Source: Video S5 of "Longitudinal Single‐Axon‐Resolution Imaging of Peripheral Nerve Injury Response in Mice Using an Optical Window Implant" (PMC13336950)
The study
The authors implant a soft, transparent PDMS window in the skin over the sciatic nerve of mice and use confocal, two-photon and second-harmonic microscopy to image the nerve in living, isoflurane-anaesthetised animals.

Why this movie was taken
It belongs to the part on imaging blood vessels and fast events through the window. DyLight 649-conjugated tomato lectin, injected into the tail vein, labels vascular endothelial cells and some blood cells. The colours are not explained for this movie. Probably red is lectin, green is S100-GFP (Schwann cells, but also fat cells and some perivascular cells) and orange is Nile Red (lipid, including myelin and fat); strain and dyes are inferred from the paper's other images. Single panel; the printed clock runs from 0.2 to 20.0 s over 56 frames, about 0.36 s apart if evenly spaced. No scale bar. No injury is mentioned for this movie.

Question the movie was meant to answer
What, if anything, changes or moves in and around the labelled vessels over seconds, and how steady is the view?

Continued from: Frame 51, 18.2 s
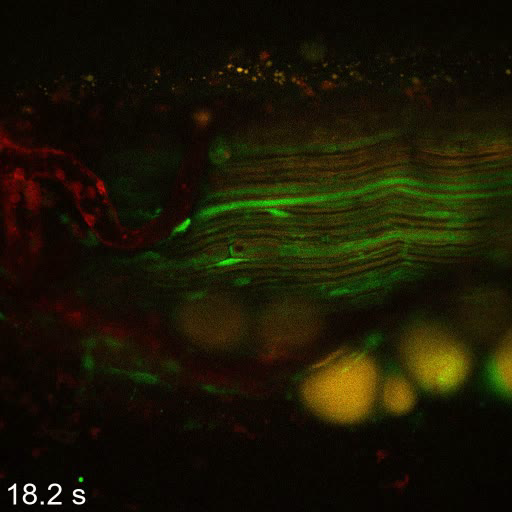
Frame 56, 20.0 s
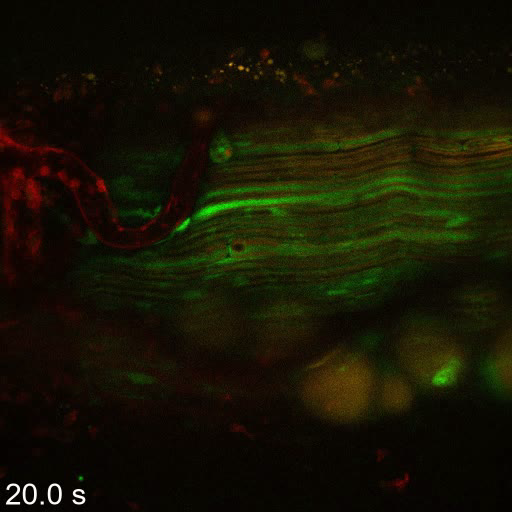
Cells go on rolling in the curving vessel as the tissue sinks again into the fibre layer. Between 18.2 and 19.3 s the cell on the near limb's inner wall moves nearly two cell widths farther from the bend, and from 18.2 to 20.0 s one ahead of it advances about as far, so both travel at one to two widths per second. The elongated body on the outer wall keeps its place, as a firmly attached leukocyte or endothelial bulge would. The near limb shows both walls around a dark lumen and stays about three cell widths across, so there is no sign of constriction or dilation. Smaller spots change from frame to frame and cannot be tracked.

From 18.2 to 19.0 s nerve, fat and vessel hold almost still; by 19.3 s the adipocytes dim, the forked S100-GFP cell fades and the GFP patch on one adipocyte condenses, most strongly by 19.7–20.0 s. This slower swing, about 1.8 s after the jerk, could be another phase of breathing or an undersampled pulse. No sixth jerk occurs, but at the usual spacing none would be due until about 21 s.

In this plane, two far-flank fibres show narrow, dark pinches in consecutive frames, better candidates for nodes of Ranvier than earlier ones, although myelin clefts remain possible.

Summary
A sciatic nerve, its sheath vessel and neighbouring adipocytes ride together on a moving body, while labelled blood cells roll along the vessel wall. Five abrupt excursions (2.4, 6.0, 10.3, 13.9 and 17.5 s) replace the fat with deeper nerve fibres, mostly along the flanks of a dark interior. Each reverses within one frame, then settles more slowly. Intervals of 3.6–4.3 s, about 16 per minute, most likely reflect breathing. That is slow: lightly anaesthetised mice breathe far faster (about 260 per minute at low isoflurane, PMC8493718), so anaesthesia would have to be deep, and no breathing trace excludes twitches.

The resting layer also drifts deeper. At 0.2 s adipocytes and a lectin-lined band dominate; by 14.6 and 20.0 s, S100-GFP strands and Nile Red lines around dark cores span the nerve, as expected of Schwann cells along myelinated axons. The tissue cells keep their arrangement, so nothing suggests remodelling, injury or lipid loss.

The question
The whole tissue moves, and the view is recoverable but not steady: 6.0 s shows the excursion, 6.4 and 10.7 s the recoil, and comparing 0.2 with 20.0 s the drift. Sideways position returns closely, so most movement is in depth.

Inside the curving vessel, rounded lectin-labelled bodies can be followed from 10.7 s on. They move one way along the near limb's inner wall, away from the bend, at about one to two cell widths per second (11.4–13.6, 15.0–17.2 and 18.2–20.0 s); one creeps at a quarter of a width per second. They are most likely leukocytes rolling in a venule, so blood probably runs from the limb crossing the nerve round the bend and outward. The near limb stays about three cell widths across, with no evident calibre change. Free-flowing blood is not resolved: in other mouse venules it runs near 2,000 µm/s (PMC2217554), too fast to follow here.

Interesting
So many cells rolling slowly suggests a venule with activated endothelium, since inflammation slows rolling elsewhere. Surgery, the implant or the lectin itself might cause it. I am confident that the cells advance, and fairly confident that they are leukocytes; a leukocyte label, blocking P-selectin and comparing early with late times after implantation would test this.

One elongated lectin-labelled body stays at the near limb's outer wall from 10.7 to 20.0 s while cells roll past. It could be a firmly attached leukocyte or a bulging endothelial cell; a nuclear and a leukocyte label would decide.

Two far-flank fibres show narrow pinches in nearly the same places at 14.6 and 20.0 s. They are probably nodes of Ranvier, with moderate confidence, but could be myelin clefts. Staining for Caspr and nodal sodium channels would tell.

The fibres share one bend that survives every jerk. It could be normal slack, local tethering or slight compression by the sheath or implant. The bend is real with high confidence; its cause is uncertain. Extending the leg while imaging collagen by second harmonic should straighten slack but leave a tethered kink.

